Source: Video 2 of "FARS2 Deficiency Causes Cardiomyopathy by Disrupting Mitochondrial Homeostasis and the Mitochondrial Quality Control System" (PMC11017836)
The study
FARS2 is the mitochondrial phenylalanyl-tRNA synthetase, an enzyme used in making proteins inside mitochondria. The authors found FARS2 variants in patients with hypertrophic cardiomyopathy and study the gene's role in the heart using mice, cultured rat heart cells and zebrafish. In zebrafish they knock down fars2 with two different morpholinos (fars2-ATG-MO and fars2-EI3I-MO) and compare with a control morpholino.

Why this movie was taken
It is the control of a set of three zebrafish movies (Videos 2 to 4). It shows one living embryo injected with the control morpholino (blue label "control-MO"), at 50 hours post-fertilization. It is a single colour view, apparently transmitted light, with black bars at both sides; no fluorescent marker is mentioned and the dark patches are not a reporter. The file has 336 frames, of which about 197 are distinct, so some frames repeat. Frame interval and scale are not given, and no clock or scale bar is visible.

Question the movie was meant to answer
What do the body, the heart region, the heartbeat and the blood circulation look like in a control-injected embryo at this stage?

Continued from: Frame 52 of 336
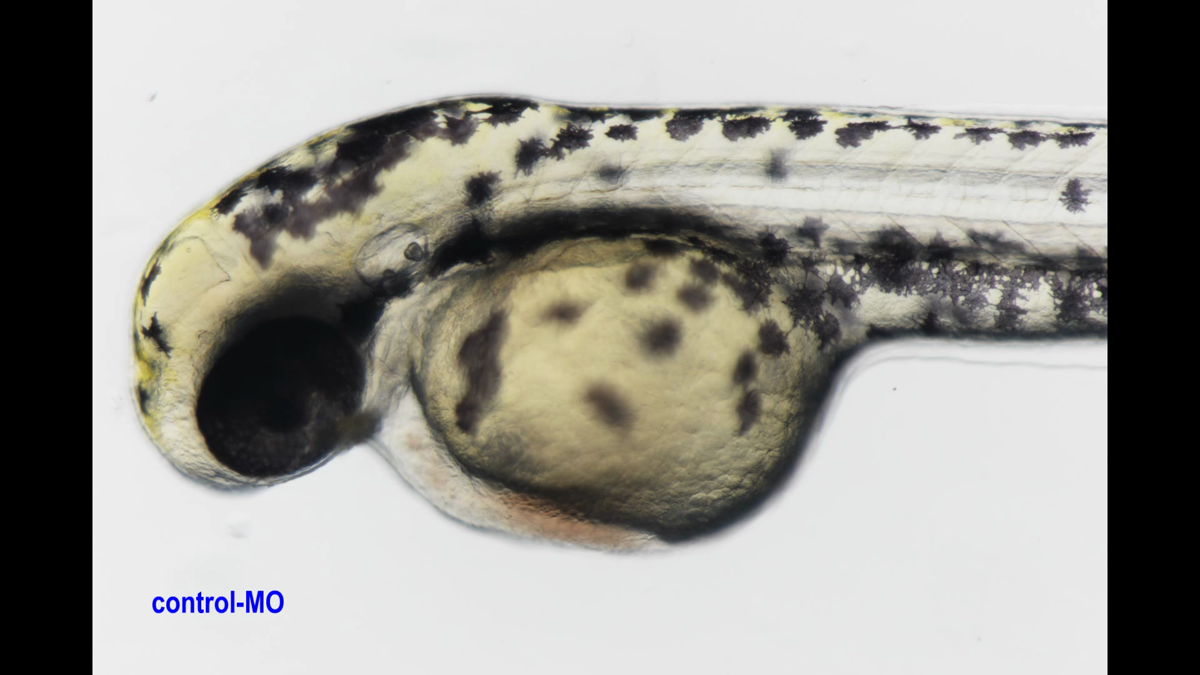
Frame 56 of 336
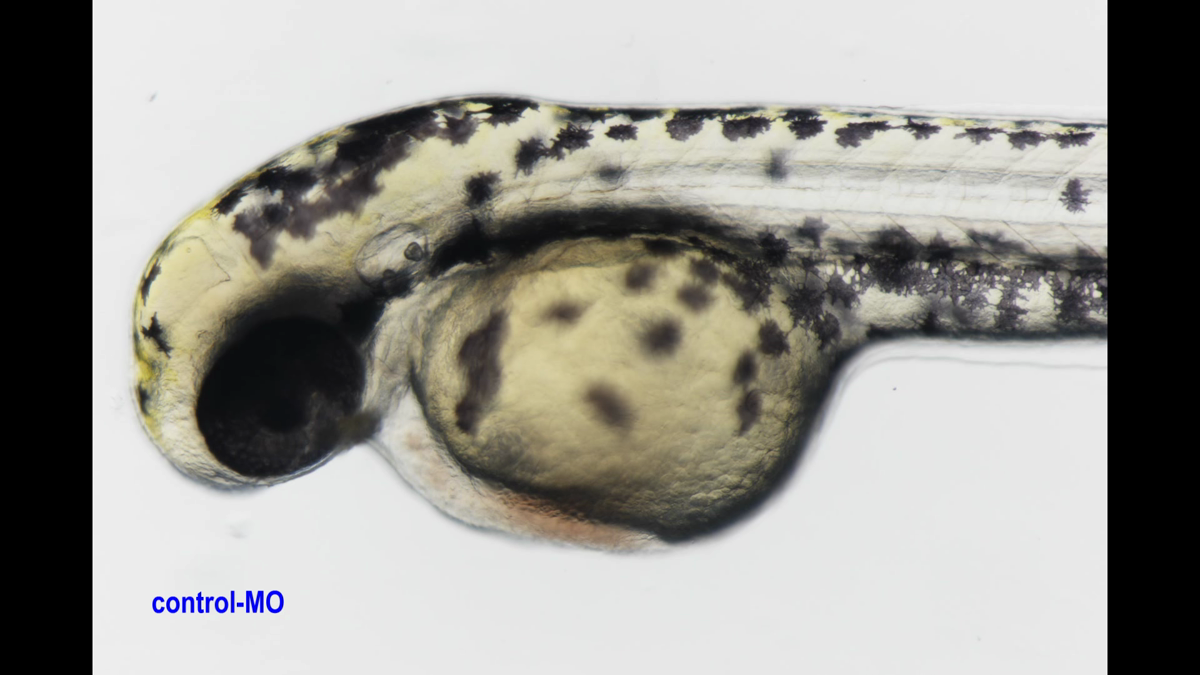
The heart shows no new phase over this short interval. The compact middle patch, the blush at the yolk end and the red-cell strip are all unchanged because the same instant is still on screen, so this is not a pause between beats.

The trunk is equally unchanged here, but the steps already passed show that it is perfused. Each time a new instant appeared, the grainy red-cell pattern changed along two lines just under the notochord, at the levels of the dorsal aorta and cardinal vein, while muscle and melanophores around them held still. Pigment hides part of that level and no cell can be followed from one instant to the next, so the movie shows that trunk blood moves but not its speed or direction. The motionless body also makes twitching an unlikely cause of the cardiac changes.

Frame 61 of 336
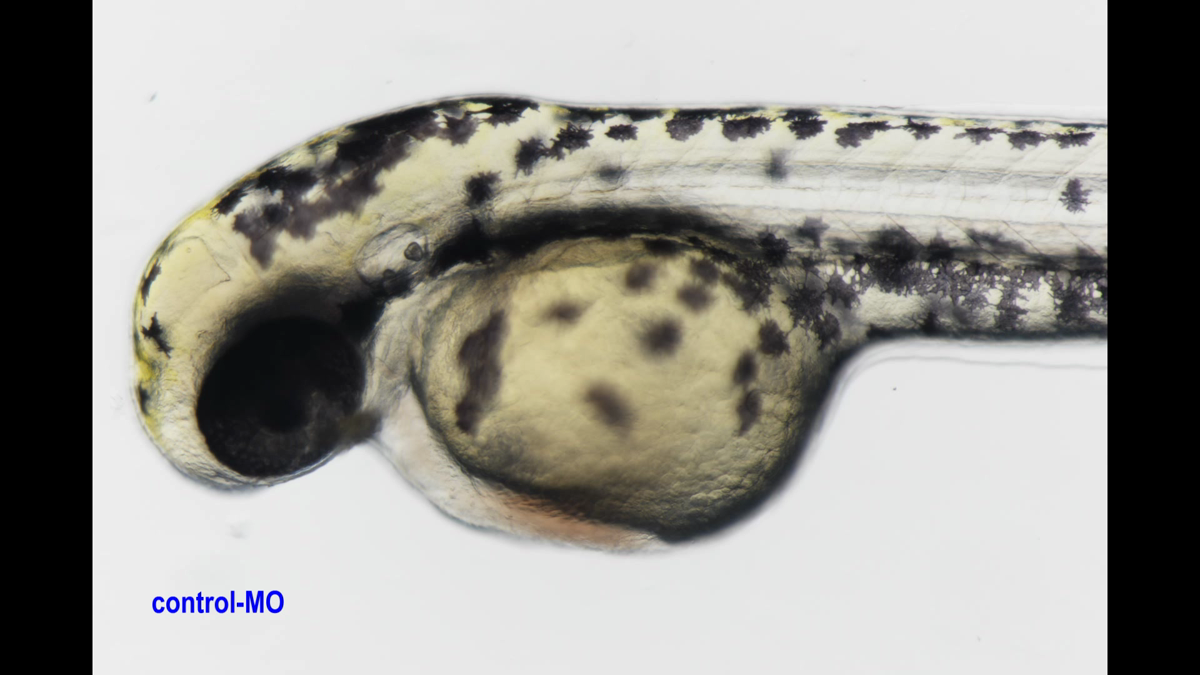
The atrium has probably emptied into the ventricle. In one step near the start of the interval, the patches in the middle and at the yolk end of the heart thin out, and the blush at the gill end, nearly absent before, becomes broad and clear. Less blood toward the veins and more toward the gills is the distribution expected once the atrium has contracted and the ventricle is full.

The front end of the red-cell strip stands out more sharply against the cleared tissue, and the strip gains a little tint, which fits venous blood collecting while the atrium is contracted. A similar sequence followed the first abrupt fade, and its return strengthens the case for a repeating heartbeat. It does not give the beat period, because beats or parts of beats could pass unseen between the instants shown. The pericardium stays snug and the trunk is still apart from its moving blood.

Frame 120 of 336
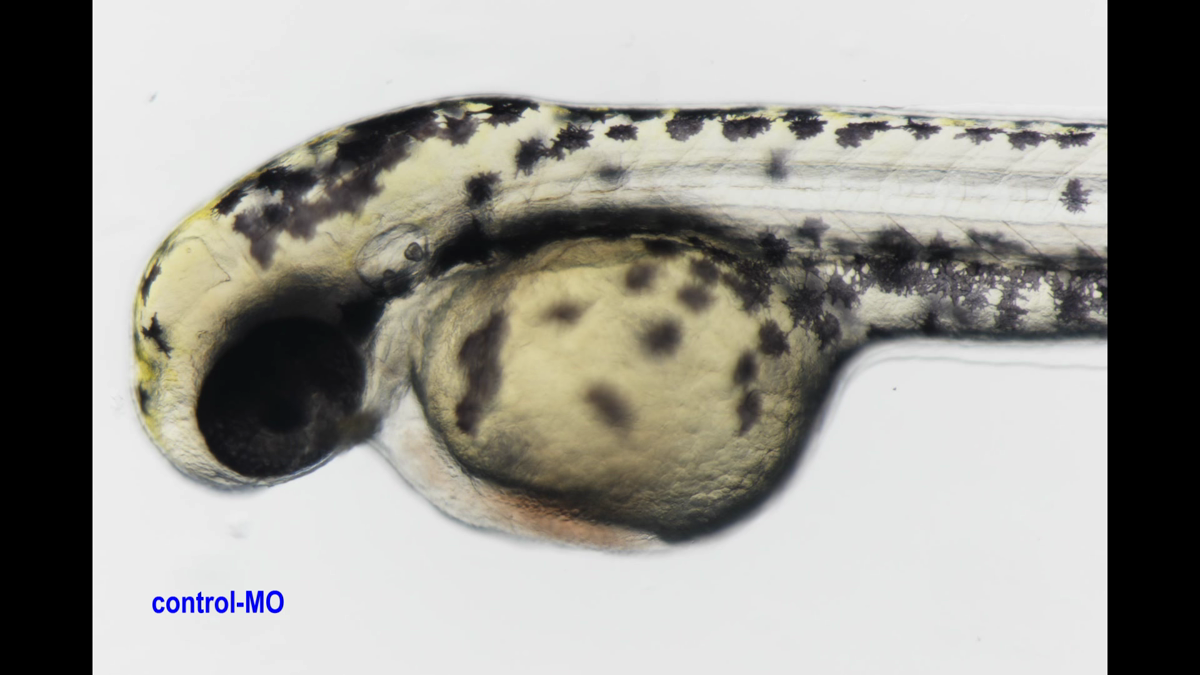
The heart is still beating steadily, with no sign of failing after several more beats. The atrial and gill ends of the heart keep exchanging tint, and late in this interval the red-cell strip is again full, then pales as the yolk end of the heart fills. Around frame 70 the yolk end clears almost completely with the gill end full, much as it did near frame 17. The strip's overall width matches the start, so venous blood is neither backing up nor running out.

A new instant of the embryo appears only about every six frames, so each beat is sampled about twice. Similar states recur after two such instants, about 13 frames, but they slip slightly each time, so 13 frames is not the period. The slip fits a beat of about 14 frames or, equally well, about 11, and the phases I strung together from frame 11 to 61 came from about four beats, not one or two. With so few samples, the order of chamber movements cannot be read from successive instants.

Red cells go on moving in the trunk vessels. The pericardium stays snug, with no fluid building up. The grey patch on the front of the yolk is steady and is probably a deeper pigment cell.

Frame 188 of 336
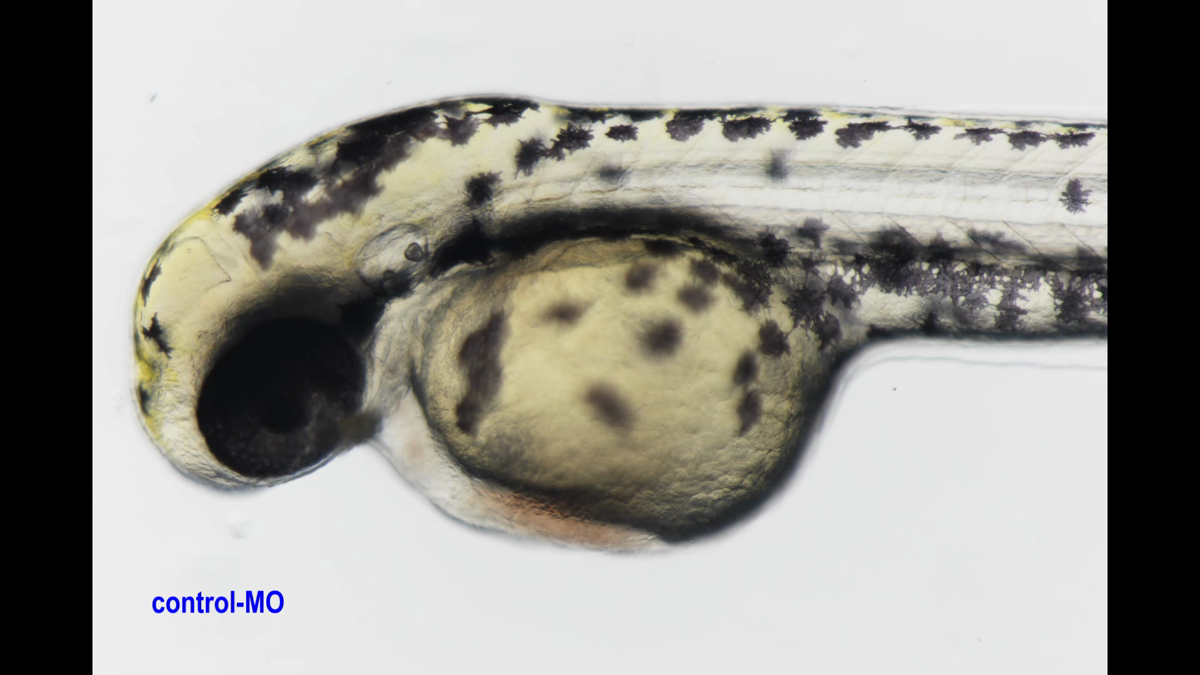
The heart is still beating in much the same way, about five or six beats later. In the last change, around frame 182, the yolk end of the heart, strongly tinted just before, becomes pale, while blood lies in a small patch in the middle and in a blush that returns at the gill end. An atrium that has contracted and filled the ventricle would do this. The chamber walls cannot be traced, so the middle patch could be in the ventricle or at the passage between the chambers.

The red-cell strip is grainy and paler while the yolk end is full, then regains a more even tint as the yolk end empties. This fits the veins giving up blood to the relaxing atrium and collecting it again when the atrium contracts. The near-complete clearing of the yolk end seen around frames 17 and 70 also recurs around frame 127 and again here, at even spacings of about 56 frames. Such an even return is expected of a steady rhythm sampled about twice per beat.

Neither region has lost its tint over the longer interval, red cells keep moving in the trunk vessels, and the pericardium stays snug, so this control heart shows no sign of congestion or oedema.

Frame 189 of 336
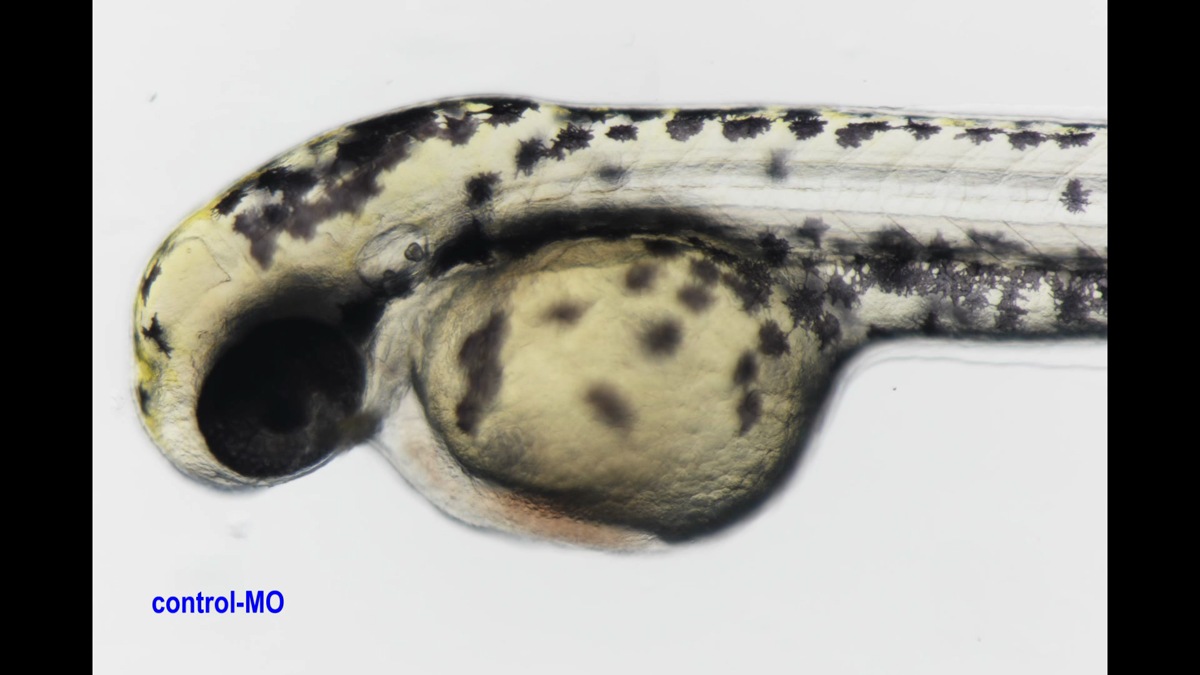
The atrium has probably refilled while the ventricle begins to lose blood. In a single frame step the yolk end of the heart, which had been pale, becomes strongly tinted, joining the patch in the middle, while the blush at the gill end weakens. The red-cell strip loses tint at the same moment and looks grainier, which fits venous blood passing into a relaxing atrium.

The gill end keeps more tint than it does in its palest state, so any ventricular ejection has been caught only partway, and no wall or valve can be followed. The step also spans a larger fraction of a beat than one frame, since each instant is held for about six frames, roughly half a beat. Even so, a near-complete swing at the yolk end within half a beat is too fast for slow drift and is expected of contracting muscle. The pericardium stays snug and the trunk still.

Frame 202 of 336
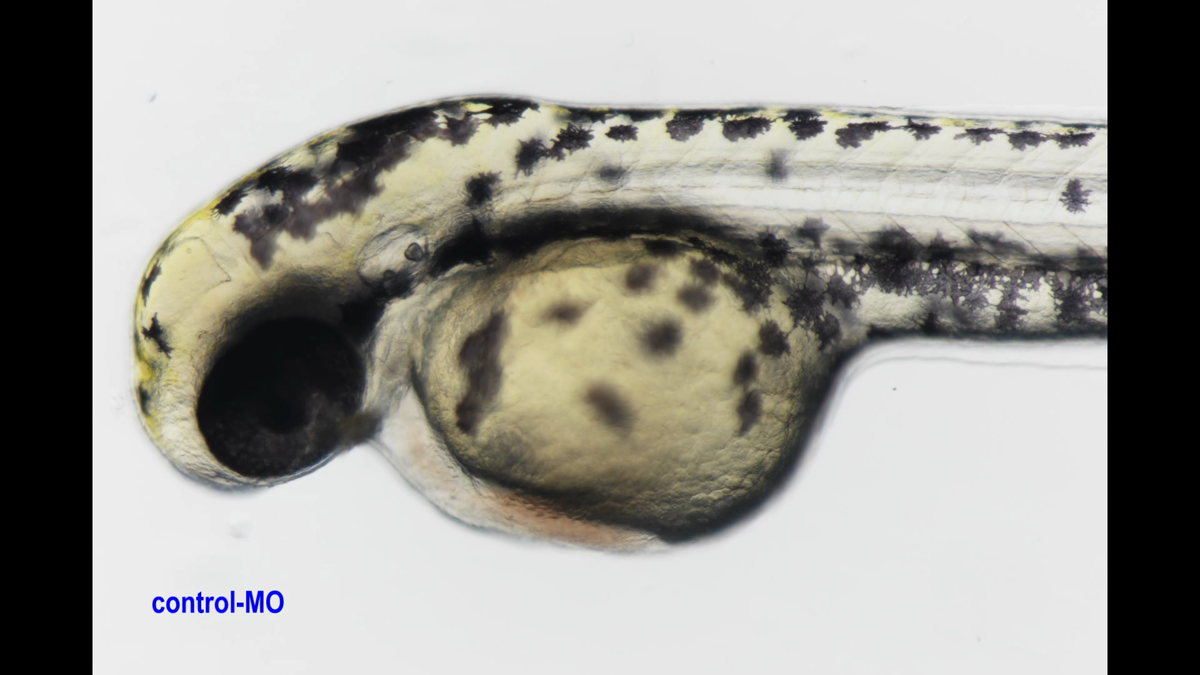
The heart returns close to its starting state after passing through the opposite one. At first the yolk end is strongly tinted and the strip pale. The yolk end then clears partly, blood gathers into a compact patch in the middle, and the red-cell strip regains tint. Late in the interval the yolk end fills again, the strip pales, and the blush at the gill end is somewhat stronger than at the start. Atrial filling from the veins, atrial emptying with the veins recharging, and renewed atrial filling would give these three states.

Only these three instants are shown, so the sequence between them is not seen and the same likeness could come from a beat slightly longer or shorter than 13 frames. The imperfect match at the gill end shows that the heart has not come back to exactly the same moment, and this slip between near-repeats is what a beat of about 14 or 11 frames would give. No chamber wall can be followed. The pericardium stays snug; without a known frame interval, neither value gives a heart rate.

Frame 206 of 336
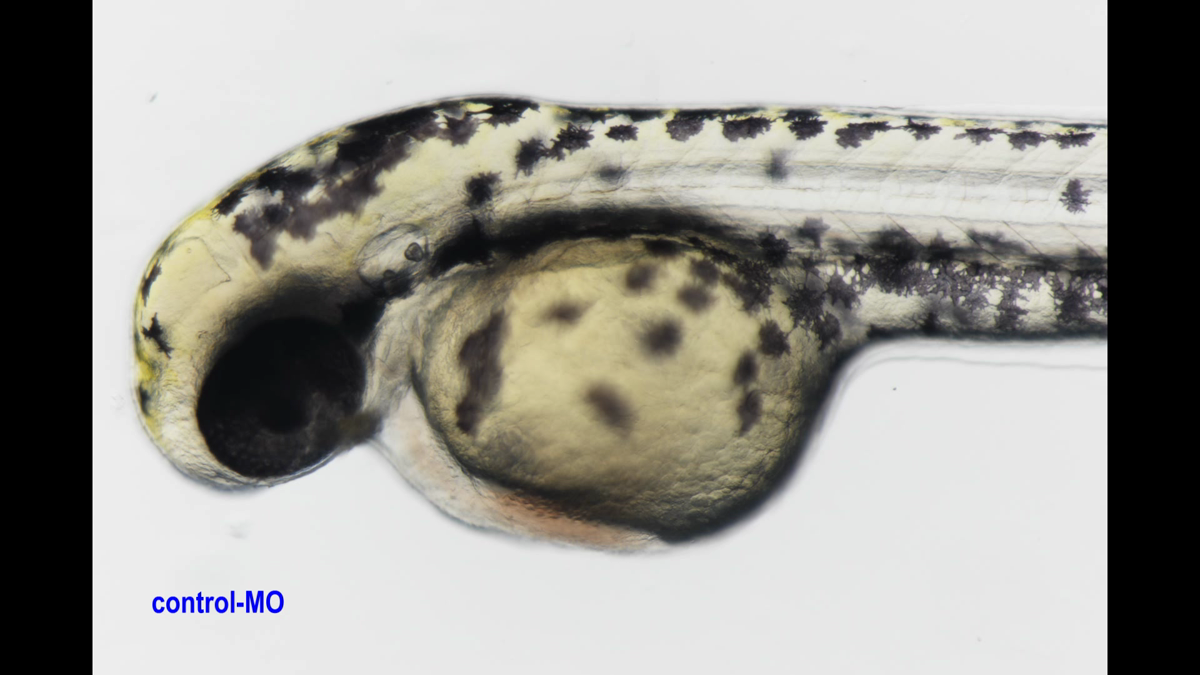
The heart shows no new moment of its beat over this interval. The blush at the yolk end, the patch in the middle and the fainter blush toward the gills all keep their strength and position. The red-cell strip likewise keeps its tint, becoming only marginally better defined. The same instant is being held, so the atrium still appears filled, but nothing here shows it contracting or the ventricle receiving blood.

The red cells in the vessels below the notochord are equally fixed, whereas they were rearranged at each earlier step, which confirms that no time has passed rather than that the circulation has paused. In other zebrafish hearts contraction starts at the venous pole and passes through the atrium to the ventricle (PMC3473062), but this interval cannot test that order. The pericardium stays snug.

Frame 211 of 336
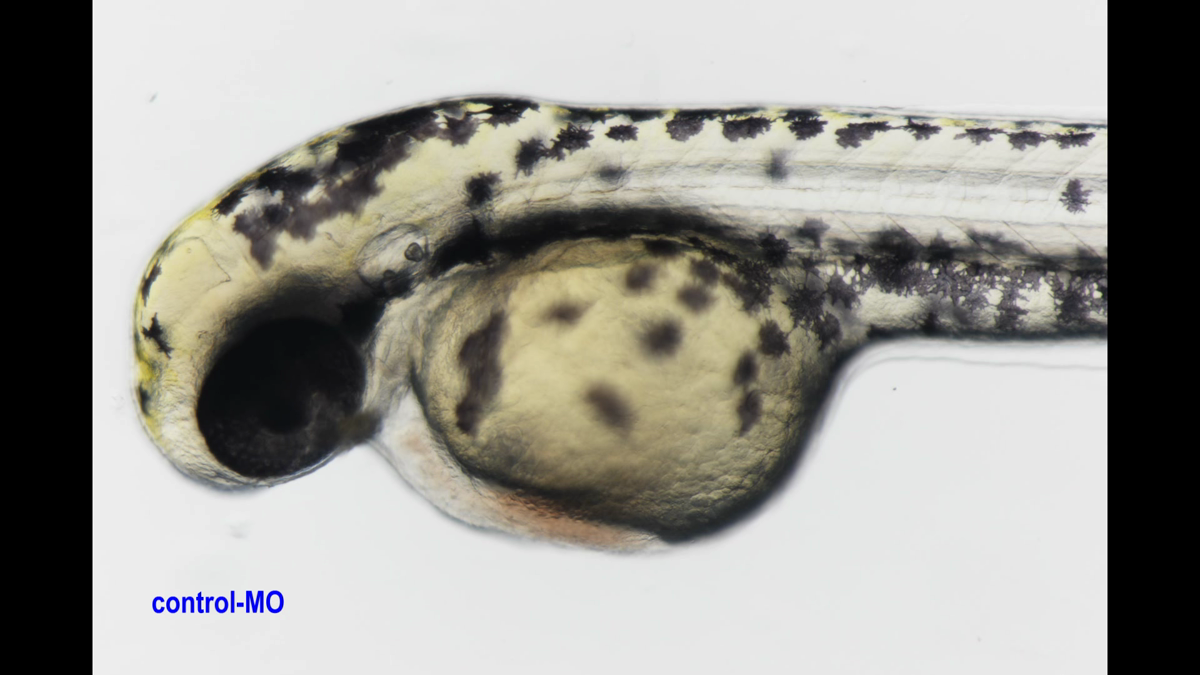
The ventricle has probably contracted while the atrium stays filled. In one step near the start of the interval the blush at the gill end fades to its palest state, and blood in the middle of the heart gathers into a small, sharp patch. The yolk end keeps about the same tint as before, so the atrium has not visibly emptied. A ventricle squeezing blood toward the gill arches would clear the gill end and leave a narrow, blood-filled lumen.

The red-cell strip gains slightly, which fits veins collecting blood once the atrium is full, but the gain is small. This is the same distribution seen at frames 11 and 52, so the heart keeps returning to it. Blood leaving through the outflow tract is not visible, and with no traceable wall, redistribution inside a chamber remains possible. Red cells in the trunk vessels are rearranged at the same step, while muscle and pigment beside them hold still. The pericardium stays snug.

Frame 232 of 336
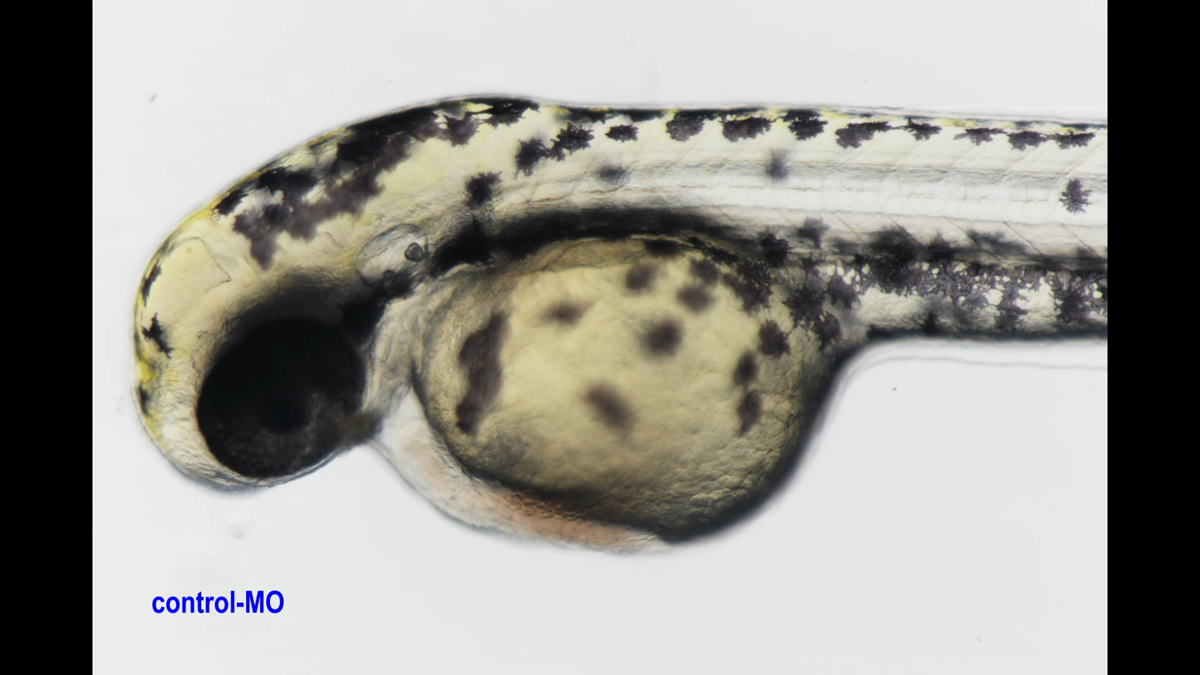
The heart is still in its regular beat, filling and emptying with no drift in its working state. Over this interval the gill end is tinted, pale, tinted and pale again in successive instants. In the last change the blush at the gill end, broad while the yolk end is nearly clear, fades, and the yolk end becomes strongly tinted. Atrial refilling with ventricular ejection would produce this, though no wall can be traced. The red-cell strip turns grainy and pales at the same step, as expected if its blood has entered the atrium.

The two ends swap tint at nearly every new instant because the embryo is shown only about twice per beat, so the likeness to earlier states supports a steady rhythm but not a period of exactly 13 frames. Neither the strip nor the pericardium has enlarged, so venous blood is not visibly backing up and fluid is not collecting. Red cells keep being replaced in the aorta and cardinal vein below the notochord, so the beat drives blood through the trunk. This is the baseline expected with fars2 left intact, but the movie does not measure mitochondrial function.

